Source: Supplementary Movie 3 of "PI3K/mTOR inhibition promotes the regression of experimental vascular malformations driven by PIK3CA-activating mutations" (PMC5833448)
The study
The authors express activating mutations of PIK3CA, found in human vascular malformations, in endothelial cells in culture and in mice, and test drugs that block the PI3K/Akt/mTOR pathway.

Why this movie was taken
It is one of four matching time-lapses (empty vector, wild-type PIK3CA, E545K, H1047R). Here, primary human umbilical vein endothelial cells carry PIK3CA-E545K, introduced by retrovirus, and are stimulated with VEGF-A. Two fields are side by side: according to the legend, left is without and right is with BEZ235, a dual PI3K/mTOR inhibitor. The panels carry no treatment labels, so the side assignment rests on the legend alone. The dose for the movie is not stated. Greyscale transmitted light, apparently phase contrast, with no fluorescent marker; background brightness is uneven across the fields. The printed clock runs from 0 to 59.75 h over 240 frames, which works out at 15 min per frame. Scale bars 200 µm.

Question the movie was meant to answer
How do the number, size, shape and behaviour of these cells compare over time with and without the inhibitor?

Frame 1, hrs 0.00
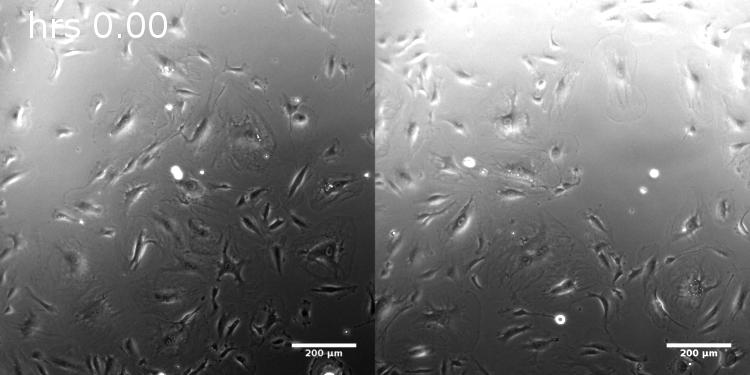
These are human umbilical vein endothelial cells, which in a vessel lining form a flat, contact-inhibited sheet. VEGF-A normally acts through VEGFR2 to activate PI3K transiently. Its catalytic subunit p110α makes PIP3 at the membrane, which recruits Akt, and Akt and mTORC1 then promote survival, growth and protein synthesis, while PIP3 also guides Rac-driven protrusion. From other work, E545K weakens the hold of the regulatory subunit p85 on p110α, so the pathway stays active with little stimulus. BEZ235 blocks both PI3K and mTOR, so the paired fields ask which behaviours depend on continued signalling.

At the start, both populations are sparse and have not formed a cobblestone monolayer; cells lie singly or in loose groups with bare substrate between them. Size varies greatly within each field: many cells are small, narrow spindles, while a few are spread over 100 µm or more, with thin, ridged margins and granular centres. The giants could be senescent or polyploid, or simply well spread, and spindle shape probably reflects low density, the mutation or both. A few rounded, bright cells may be dividing, dying or detached; one frame cannot tell. The two fields look broadly alike, so any drug effect is not yet obvious, and when BEZ235 was added is not stated.

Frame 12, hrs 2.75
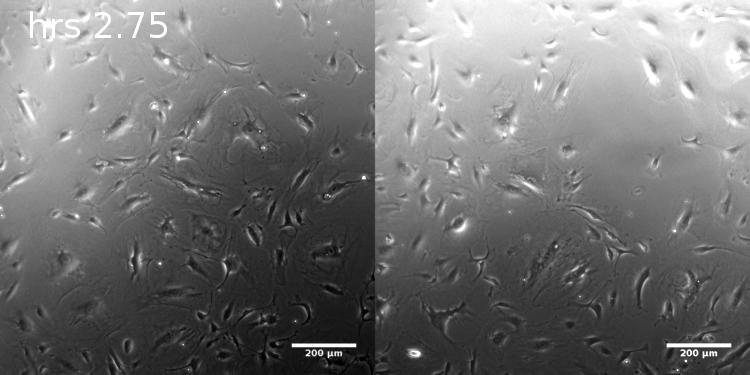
Cells in both fields are remodelling quickly, and some appear to be dividing. In the presumed BEZ235 field, several of the rounded, bright cells flattened within about an hour. Another rounded up around 1.50 h and was gone by 2.25 h, with small spread cells in its place. This timing fits mitotic rounding and daughter respreading, though detachment of a round cell cannot be excluded. If the drug was already active, such cells had probably passed the G1 checkpoint where PI3K/mTOR inhibition usually acts. One round cell on bare substrate instead darkened and spread slightly without an obvious partner, more like reattachment.

Small spindle and crescent cells turn and shift in both fields, while giants mostly stay put. The central giant in the presumed treated field became more elongated and the rounded one lost much of its smooth outline. Reduced PIP3–Rac protrusion could cause this, but so could ordinary retraction. Neither field yet shows a clear difference in cell number.

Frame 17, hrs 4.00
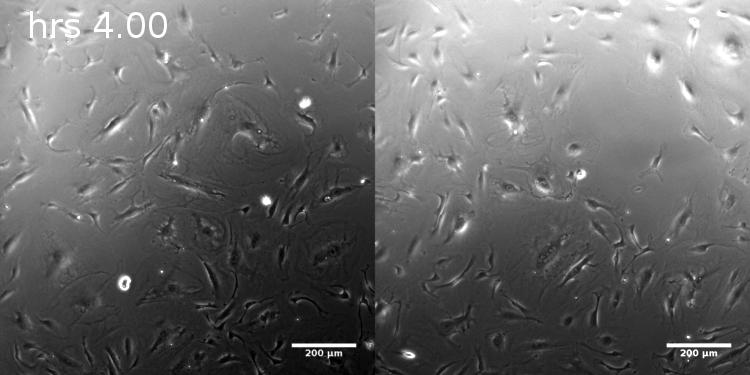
Several cells, more of them in the presumed untreated field, have pulled in their edges and rounded up, as cells do on entering mitosis. The clearest was spread at 2.75 h, round by 3.00 h, oval at 3.25 h and a flat, dark, lobed patch by 3.75 h. That course of under an hour fits mitosis and respreading, though separate daughters are not resolved. Two others there rounded by 3.25 and 3.50 h and remain round.

A fourth contracted, leaving thin retraction fibres, and next appears as a ring roughly 100 µm away. A shift that large within 15 minutes suggests it lost firm adhesion, so death or detachment is as likely as division.

In the presumed BEZ235 field, one spindle cell rounded by 3.50 h, so any drug present has not abolished rounding. Constitutive PI3K signalling could favour cell-cycle entry without the drug, but a handful of events proves nothing. The long-lived bright body near that field's edge persists too long for ordinary mitosis and is probably a loosely attached or dead cell.

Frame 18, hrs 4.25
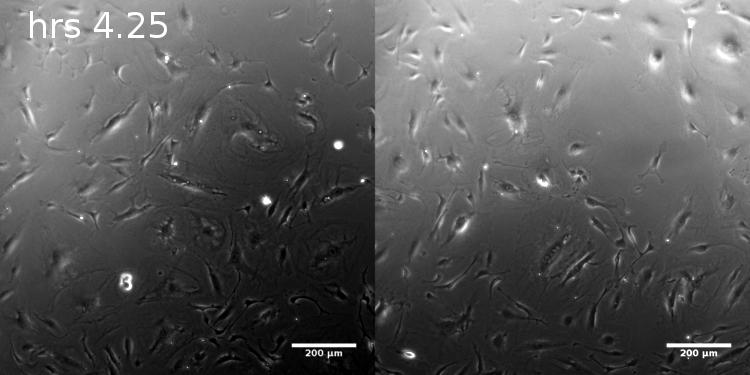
Mitotic turnover continues in both fields, with cells entering and leaving the rounded state within this 15-minute step. In the presumed untreated field, a spread granular cell right of centre pulled in its margins and is now a smooth, bright sphere on the same spot, which fits mitotic entry as adhesions disassemble and cortical tension rises. Just above it, a cell that had been round has become a cluster of small, darker lobes, probably daughters beginning to respread. Another round cell near the centre is unchanged.

The displaced ring now has two lobes with a notch between them, as in cytokinesis. This makes division likelier than my earlier note allowed, although blebbing in a dying cell could look similar.

In the presumed BEZ235 field, a bright round cell near the centre likewise became a dark, lobed cluster, so any drug present has probably not prevented mitotic exit there. These events are too few to compare division rates.

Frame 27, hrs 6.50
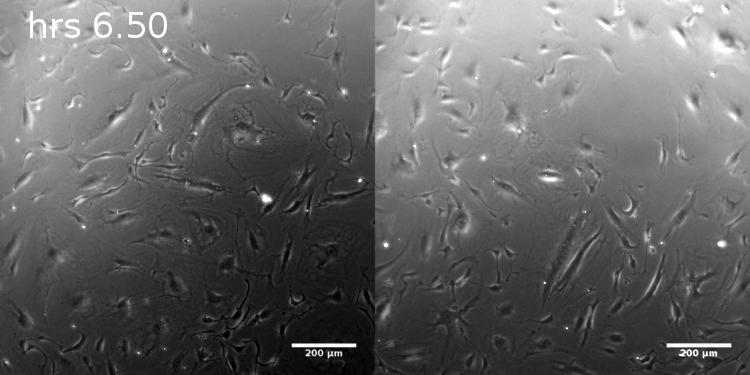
Mitotic turnover and migration continue in both fields, so any BEZ235 present has not stopped either process. In the presumed treated field, the lobed cluster near the centre opened into several small spindle cells by 5.00 to 5.50 h, which supports the earlier reading of daughters respreading. Its neighbour rounded by 4.50 h, stayed round through 6.00 h and is now lens-shaped. That could be slow mitosis or delayed readhesion, but one cell cannot show a drug effect.

In the presumed untreated field, both recent spheres divided. The two-lobed ring flattened by 4.50 h into two parallel cells, which drew apart by 5.75 h, so its 100 µm shift was that of a loosely held mitotic cell rather than a dying one. The smooth sphere became oval at 4.75 h and a pair of small dark cells by 5.00 h; the sisters have now drawn out thin processes and are moving apart. The round cell near the centre has stayed bright for about three hours, so mitotic arrest or death is likelier than the ordinary division I suggested.

Beside bare substrate in the treated field, one cell retracted its two rear prongs into a spindle while another contracted, became a crescent and left a long, thin process. Adhesion turnover and Rac-driven protrusion probably persist there.

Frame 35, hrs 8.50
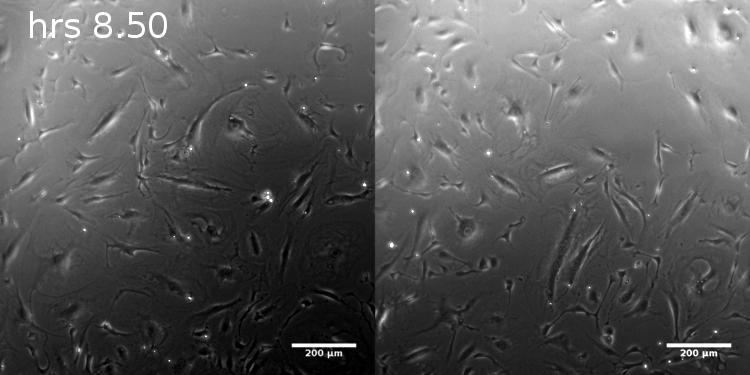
Cells in the presumed BEZ235 field are still entering and leaving mitosis, so any inhibitor present has not closed off division by 8.50 h. Near the lower margin, a cell still flat at 7.75 h was a sphere by 8.00 h and is now two-lobed, the clearest cytokinesis in this field so far. Near the outer edge, a round cell flattened by 6.75 h, and two curved cells, probably daughters, lay there by 7.25 h. These cells may have committed to division before signalling fell. The lens-shaped cell near the centre stayed bright until 7.25 h, then spread as one cell, so delayed readhesion or mitosis without cytokinesis now fits better than ordinary slow division.

In the presumed untreated field, the persistently bright central cell broke into a granular cluster, strengthening the case for death.

Migration and adhesion turnover continue in the treated field: a crescent cell lengthened alongside its neighbour, thin cells now touch end to end, and one of the paired giants shortened and drew apart.

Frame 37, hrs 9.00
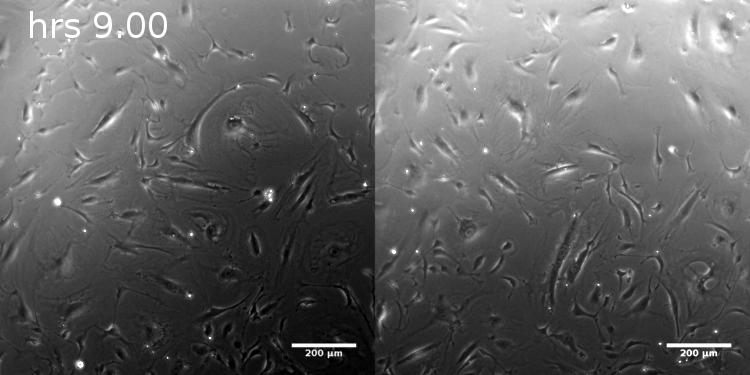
Rounding continues in both fields, so any BEZ235 present has still not blocked it. In the presumed untreated field, one cell near the lower margin was a bright sphere by 8.75 h, and another near the outer edge by 9.00 h. In the presumed treated field, the two-lobed cell near the lower margin drew into a dumbbell by 8.75 h; its upper lobe is now a small separate cell, and the other lies against neighbours, so division is well supported there. Beside a long bipolar neighbour, a branched cell rounded between 8.75 and 9.00 h, leaving a thin process attached. It had already been bright, contracted and shifting for about an hour, so motile contraction with weak adhesion fits at least as well as mitotic entry.

Motility also persists there. A small cell that had come up to touch the tail of that bipolar neighbour let go by 8.75 h and has moved off, so these were neighbours breaking contact rather than sisters. A long-tailed cell became compact as its tail thinned, so rear adhesions are still being released, probably by actomyosin contraction. In the untreated field, the granular, probably dying cluster persists.

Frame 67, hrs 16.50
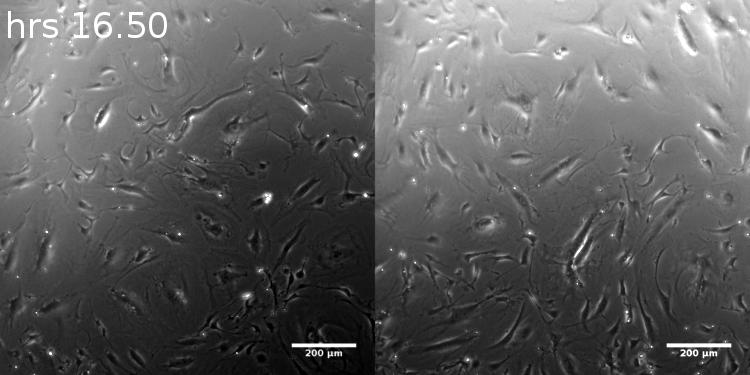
Adhesion and shape turnover now reach even the largest cells in both fields. In the presumed untreated field, small cells bend along a giant's rounded border, which loses its smooth arc between 12.75 and 16.50 h while its granular centre shrinks. The giant is probably retracting its lamella, perhaps as neighbours compete for its substrate. In the presumed BEZ235 field, the long granular giant breaks into an irregular, speckled body by 14.00 h and is a narrow, bright ridge by 16.50 h. Contraction or stress is likely; vacuolation or early death is possible.

Smaller treated cells still spread, lengthen into spindles and shorten again, so their motility machinery persists. Two are spheres at 10.25 h and gone by 11.50 h, and another is round at 14.00 h, consistent with continuing mitosis. This late, they are less easily explained as cells committed before signalling fell, unless drug exposure began late. In the untreated field, the outer-edge sphere turns oval at 9.75 h and is two small cells by 10.25 h, a prompt division. The lower-margin sphere stays round until about 11.25 h, then becomes irregular with thin processes, too slow for ordinary mitosis. The populations began level, but by 16.50 h the treated field holds roughly a quarter more cell bodies.

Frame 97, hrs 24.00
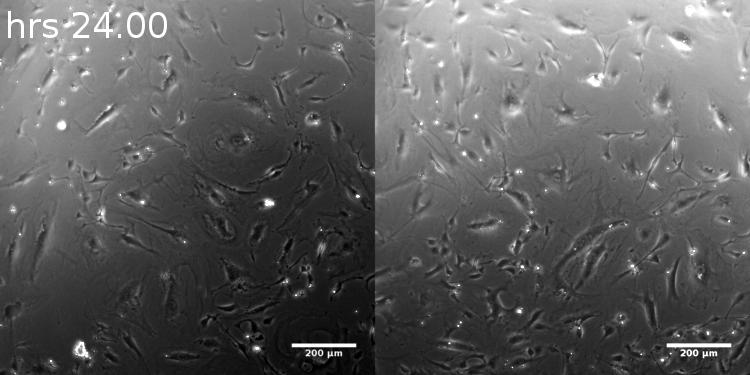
Even the largest cells can contract and spread again, but one giant is lost outright. Between 23.25 and 23.50 h, a spread, speckled giant near the lower margin of the presumed untreated field pulls off within 15 minutes. It leaves bare substrate about 200 µm across and a bright granular clump, so sudden detachment, probably with death, is likely. In contrast, the untreated giant that had drawn in by 16.50 h, above the persistent bright body, spreads into a rounded territory again by 24.00 h, with a spindle neighbour curved along its border. In the presumed BEZ235 field, the bright ridge thickens by 17.75 h, then flattens into a broad, granular, leaf-shaped territory. This makes the early death I suggested unlikely, though its two parallel bodies may be separate cells.

Beside the treated giant, long spindles give way to clusters of short, small cells. Division, shortening and immigration could all contribute; the drug's block on mTOR-driven growth could also keep cells small. Bright spheres there at 20.25, 21.50 and 22.75 h are gone by the next view, fitting mitosis or drifting detached cells. Since the start, the treated field has gained roughly a quarter in cell bodies and the untreated field has lost roughly a fifth, so the two now differ clearly. Neither has formed a monolayer.

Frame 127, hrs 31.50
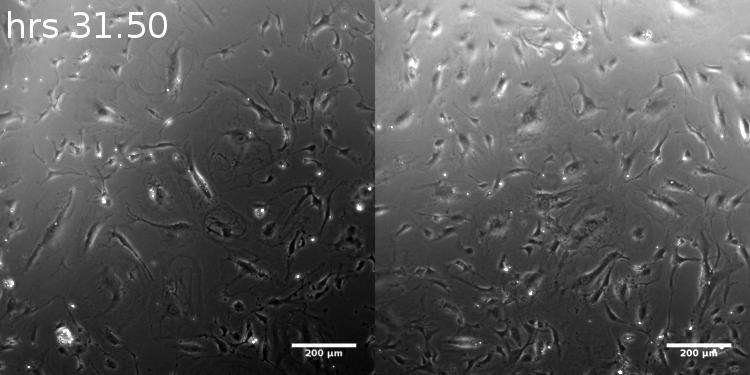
Endothelial cells in the presumed BEZ235 field make and break contacts within hours, so any inhibition present has left protrusion and adhesion turnover working. Near the upper centre, neighbours joined into a branched chain between 25.25 and 26.50 h and stayed linked through 29.00 h, then were mostly separate short cells by 30.25 h. VEGF-stimulated endothelium can form cords, but this contact was transient.

Nearby, a compact cell became a thin-walled ring by 27.75 h, enlarged by 29.00 h, and is now a pronged cell with a smaller loop. It probably curled around bare substrate or opened a hole in its lamella; a large vacuole is less likely.

The treated leaf-shaped giant has shortened into a granular patch, while a long neighbour has flattened into a granular body with thin processes. Transient spheres at 25.25 and 26.50 h could be mitotic or detached.

The untreated giant stays spread with a more ridged, irregular margin. Neither field is confluent, but their numbers keep diverging: compared with the start, the untreated field has roughly a quarter fewer cell bodies and the treated field roughly 40% more. Death, division and movement across the field edges could all contribute.

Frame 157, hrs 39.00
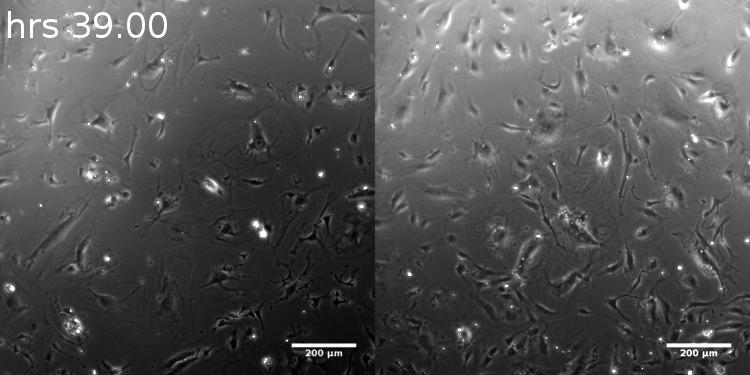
Cells in the presumed BEZ235 field can still polarise strongly. A branched cell right of centre forms a fork-ended spindle by 34.00 h, roughly doubles in length to about 300 µm by 37.75 h and holds that shape at 39.00 h. Such slow, sustained elongation probably needs microtubule-supported extension at both ends with firm tip adhesion, so any inhibition present has spared these. A broad cell above it lengthens by 35.25 to 36.50 h but then shortens, so elongation is not stable in every cell.

The treated granular giant becomes a compact, brightly speckled patch; vacuolation or stress is likelier than healthy spreading, though death is unproven.

In the presumed untreated field, dark, spread cells flank the old bright body from 34.00 to 36.50 h. At 37.00 h it is drawn out along a bright bridge, and by 37.25 h two bright spheres lie about 85 µm apart; they then close up and are touching by 38.25 h. Sisters normally move apart, so a neighbour rounding beside the dead body, or the body breaking up, fits better than division. The giant's body becomes triangular within a faint lamella. This field has now lost over a third of its cell bodies since the start, while the treated field keeps its gain and holds about twice as many.

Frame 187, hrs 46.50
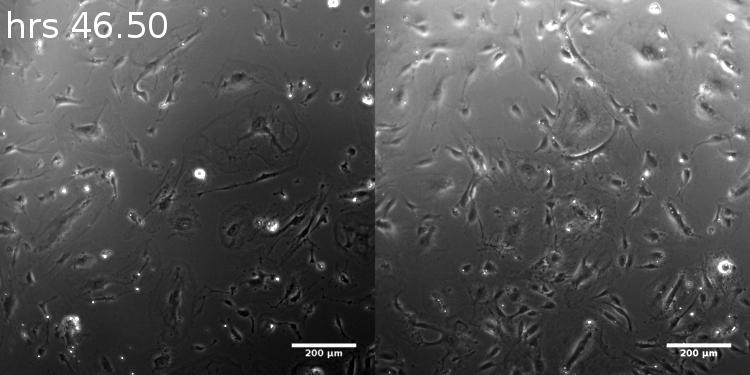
Endothelial cells still mould themselves around giant neighbours. In the presumed BEZ235 field, a spindle beneath the spread giant lengthens from 44.00 h and is a smooth arc along its border by 46.50 h. Probably contact guidance, or repulsion from the giant's edge, makes it track the margin. In the presumed untreated field, a long curved process follows a giant's border, though it may belong to the giant itself, and a spindle below it is stretched to nearly 300 µm by 46.50 h, so such elongation is not drug-specific.

The treated fork-ended spindle did not last: parallel bodies lie there from 40.25 h and only shorter cells by 44.00 h, so my single 300 µm cell may have been overlapping neighbours.

A granular treated cell rounds up between 41.50 and 42.75 h and stays bright through 46.50 h. This is long for normal mitosis, suggesting arrest or death. The speckled giant loosens into a broken granular patch, making degeneration likelier.

Of the untreated paired spheres, one has faded to a dim granular remnant by 44.00 h while the other stays bright; neither respreads, so death fits better than division. Another bright untreated cell, oval at 39.00 h, is a sphere from 45.25 h, suggesting slow detachment. The untreated field is down to roughly half its starting number of cell bodies.

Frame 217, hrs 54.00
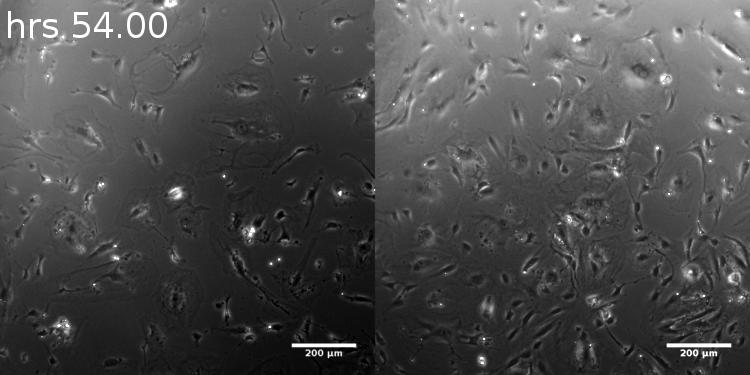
Endothelial cells in the presumed BEZ235 field can still rearrange from a giant's border into a branched chain, so adhesion and protrusion persist this late. The curved spindle holds its arc while other cells gather beneath it from 49.00 to 50.25 h. By 52.75 h parallel strands replace the arc, and by 54.00 h thin processes link several cells there. The giant's border is also less distinct, so it may have retracted or lost the guiding edge. A nearby small cell draws out a long tail by 50.25 h, probably through delayed rear release.

In the presumed untreated field, the bright sphere from 45.25 h becomes an oval, striped body by 50.25 h and now seems to sit within a faint lamella. If it is the same cell, this favours readhesion over my earlier reading of slow detachment. The spindle below the giant has shortened. The paired spheres are now an irregular bright cluster, making death likelier still.

The treated field now holds about two and a half times as many cell bodies as the untreated one, which has stayed near its reduced number since 46.50 h. The loss there has therefore slowed, or is being balanced by new cells.

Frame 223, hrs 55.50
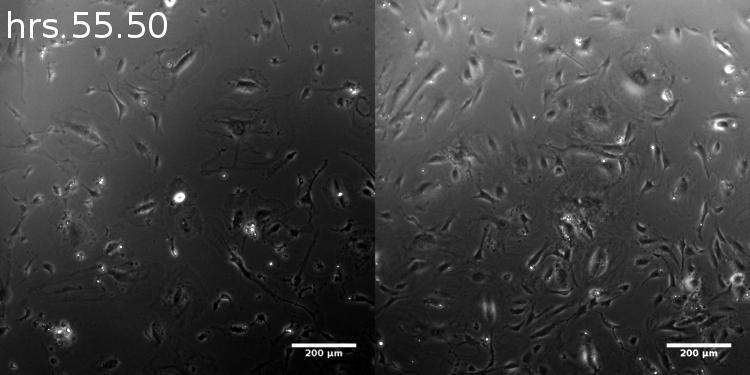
Endothelial cells in the presumed BEZ235 field are pulling their branched chains apart, so these links are transient contacts rather than stable cords. Beside the bare gap right of centre, two cells stay tethered by a thin process until 55.00 h. By 55.25 h the tether is gone and the lower cell has become compact. A second long process across the gap lasts to 55.25 h, then its upper cell is shorter and separate by 55.50 h. Slow thinning followed by quick shortening suggests the processes were under actomyosin tension and released when a junction or tip adhesion failed. Whether VE-cadherin junctions ever formed cannot be seen.

Similar retraction occurs in the presumed untreated field, where a curved spindle shortens by 55.50 h, so it is not drug-specific. The striped bright body there becomes a smooth, very bright oval by 55.00 h and is nearly round at 55.50 h, which weakens my readhesion reading: it may be a loosely attached cell lying over another's lamella, though mitotic re-rounding remains possible.

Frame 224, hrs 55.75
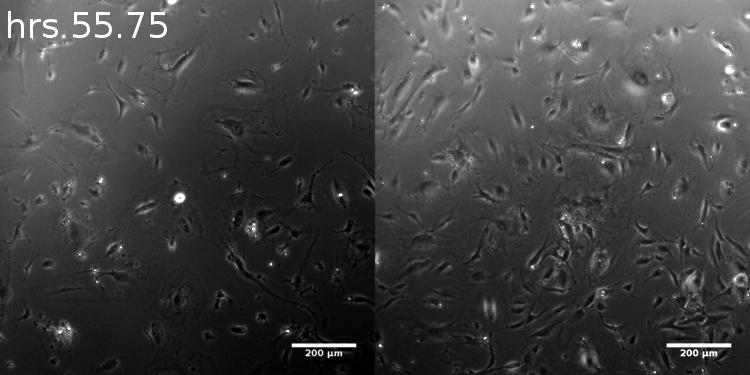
Endothelial cells in the presumed BEZ235 field are rebuilding contacts soon after breaking them, so tether loss is part of repeated probing rather than lasting separation. The compact cell beside the bare gap has put out a thin, curved process that now appears to meet one reaching down from its upper neighbour. This could be filopodium-like actin extension by one or both cells; whether a junction forms cannot be seen. Just below the gap, a small crescent cell has gained a prong toward open substrate, while the spindle to its right has pulled in its lower tail. Extension and rear release therefore still run side by side within 15 minutes, with any inhibitor present.

In the presumed untreated field, the bright oval has become a nearly uniform sphere. That continues the rounding seen earlier and fits mitotic entry or loss of adhesion; only division or prolonged rounding would separate these. Neither field visibly changes in cell number.

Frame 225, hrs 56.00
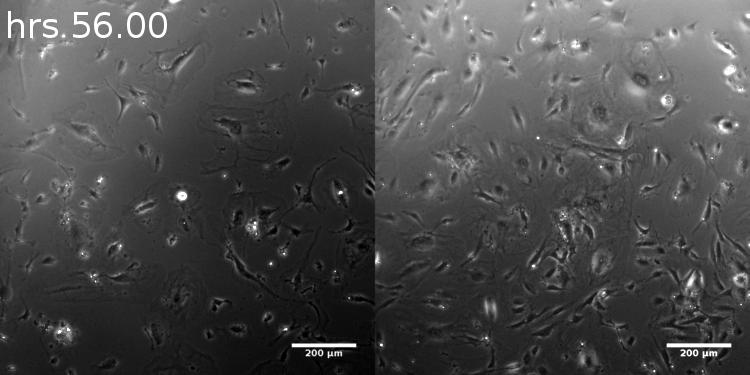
Endothelial cells in the presumed untreated field are reshaping within 15 minutes while keeping distant contacts, so this branching does not depend on the inhibitor. Right of that field's centre, a triangular cell becomes clearly branched: its upper process keeps nearly the same tip, while a thin arm now shows toward the small cells below. Actin-driven protrusion under tension probably sharpens the shape, but a faint arm may already have been there. Two of those small cells become more pointed, and a neighbour to the right draws into a crescent with a tail.

The long strand below thins sharply near its far end, leaving a curved piece beyond. It may be a process stretching between adhesions, or two end-to-end cells parting, so a single cell is not certain.

The bright sphere remains round without a cleavage furrow and has shifted slightly against its stationary neighbours. This somewhat favours loose attachment, though early mitosis remains possible. Neither field visibly changes in cell number.

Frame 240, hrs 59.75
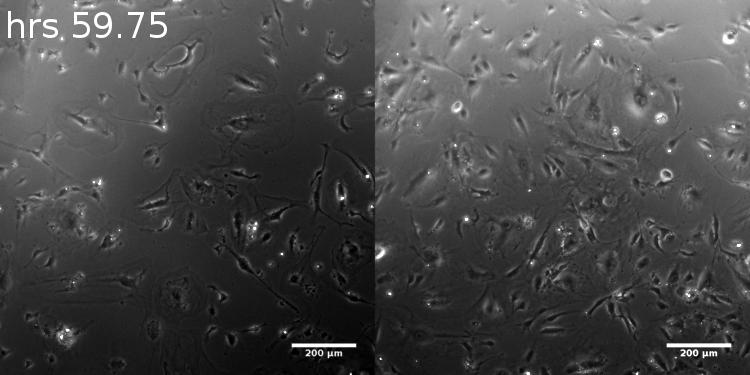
Endothelial cells in both fields are still rounding and readhering at the end, so any BEZ235 present has not shut off this cycle. In the presumed untreated field, the bright sphere drifts by about 40 µm by 57.25 h, stays round through 57.75 h, turns granular at 58.00 h and by 58.75 h has flattened on the spot into one speckled, spread body. After more than two hours round without a furrow, it respreads as one cell, so reattachment fits better than division; failed cytokinesis or early degeneration is possible. A spindle within a giant's faint outline is straight at 59.00 h but encloses a thin-walled loop by 59.50 h, so the gap opened within half an hour, probably by curling or opening a hole.

In the presumed BEZ235 field, a short cell links an upper and a lower neighbour end to end from 57.25 h. It contracts by 59.25 h and is a bright sphere by 59.75 h, while the lower cell stays spread beneath it and the upper one is separate and tailed. Rounding of the middle cell therefore probably broke the chain. Whether it would divide is unknown.

Neither field is confluent. The untreated field ends with roughly 40% fewer cell bodies than it began with and the treated field with roughly a third more, so cell loss shows on the untreated side and no growth block shows on the treated side.

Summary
VEGF-A normally activates PI3K briefly, feeding Akt/mTOR-driven growth and survival and PIP3-guided protrusion; from other work, E545K loosens the regulatory p85 subunit from p110α and keeps it active [PMC6195558]. No PI3K readout is visible here, only its possible consequences. At 0.00 h both endothelial populations are equally sparse mixtures of small spindles and well-spread giants. From 2.75 to 10.25 h, cells in both fields round up and respread within about an hour, and several resolve into two daughters (untreated 5.00 and 10.25 h, treated 8.75 h). Other spheres persist for hours, suggesting arrest, loose attachment or death. The populations then diverge. The presumed BEZ235 field gains cells during the first 30 h and holds that level; the presumed untreated field stays level to about 20 h, then falls by roughly half by 46.50 h. One untreated giant pulls off within 15 minutes at 23.50 h, leaving bare substrate. Giants otherwise contract and spread again, and small cells make and break contacts up to the end. Neither field forms a monolayer.

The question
Partly. Number: counts of cell bodies start level; by 24.00 h the presumed BEZ235 field has about 1.6 times as many, and from 39.00 h more than twice as many, through loss on the untreated side and gain on the treated side. This is the opposite of a simple growth block. Size: many treated cells are small and compact, as mTOR inhibition might produce, but crowding or division could do the same, and large cells remain in both. Shape: spindles, branched cells and giants occur in both throughout. Behaviour: rounding, division, protrusion and retraction continue in both, so none is abolished. In the matching movies, right-hand fields fall by about half with empty vector and wild-type PIK3CA and stay roughly level with H1047R, so the gain is specific to this field, not a general effect of the drug. One field per condition, migration across its edges, an unstated dose and unlabelled panels prevent a firm attribution.

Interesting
First, the presumed treated population gains cells while its untreated partner loses them. In other work BEZ235 curbed VEGF-driven migration and slightly raised death in umbilical vein endothelial cells [PMC3348043], so a gain is unexpected. Perhaps unchecked E545K signalling costs these cells and the inhibitor relieves it; in PTEN-deficient cells, mTOR drives a senescence that PI3K or mTOR inhibitors reduce [PMC6755978]. Immigration, field choice or swapped panels are also possible. I am fairly sure of the divergence, unsure of its cause. Replicate fields with nuclear tracking, EdU, death markers and phospho-Akt/S6 would test it.

Second, giants persist among small cells, in both fields from the start, and look commoner in the two mutant movies than with empty vector or wild type. They may be senescent, polyploid or simply well spread. Their presence is clear, their nature a guess. DNA content, p21, senescence-associated β-galactosidase and a mutant-expression reporter would distinguish these. A small treated cell curves along a giant's border (46.50 h), perhaps by contact guidance; membrane labelling and micropatterned edges would test this.

Third, some cells become thin-walled loops (treated 27.75 h, untreated 59.50 h), the second within half an hour. A cell may curl around bare substrate or open a hole through its lamella, as in the actomyosin-ringed tunnels that some bacterial toxins open through endothelial cells [PMC5490010]; a vacuole is possible. My confidence is low. Confocal imaging of membrane and actin with a fluid-phase dye would decide.

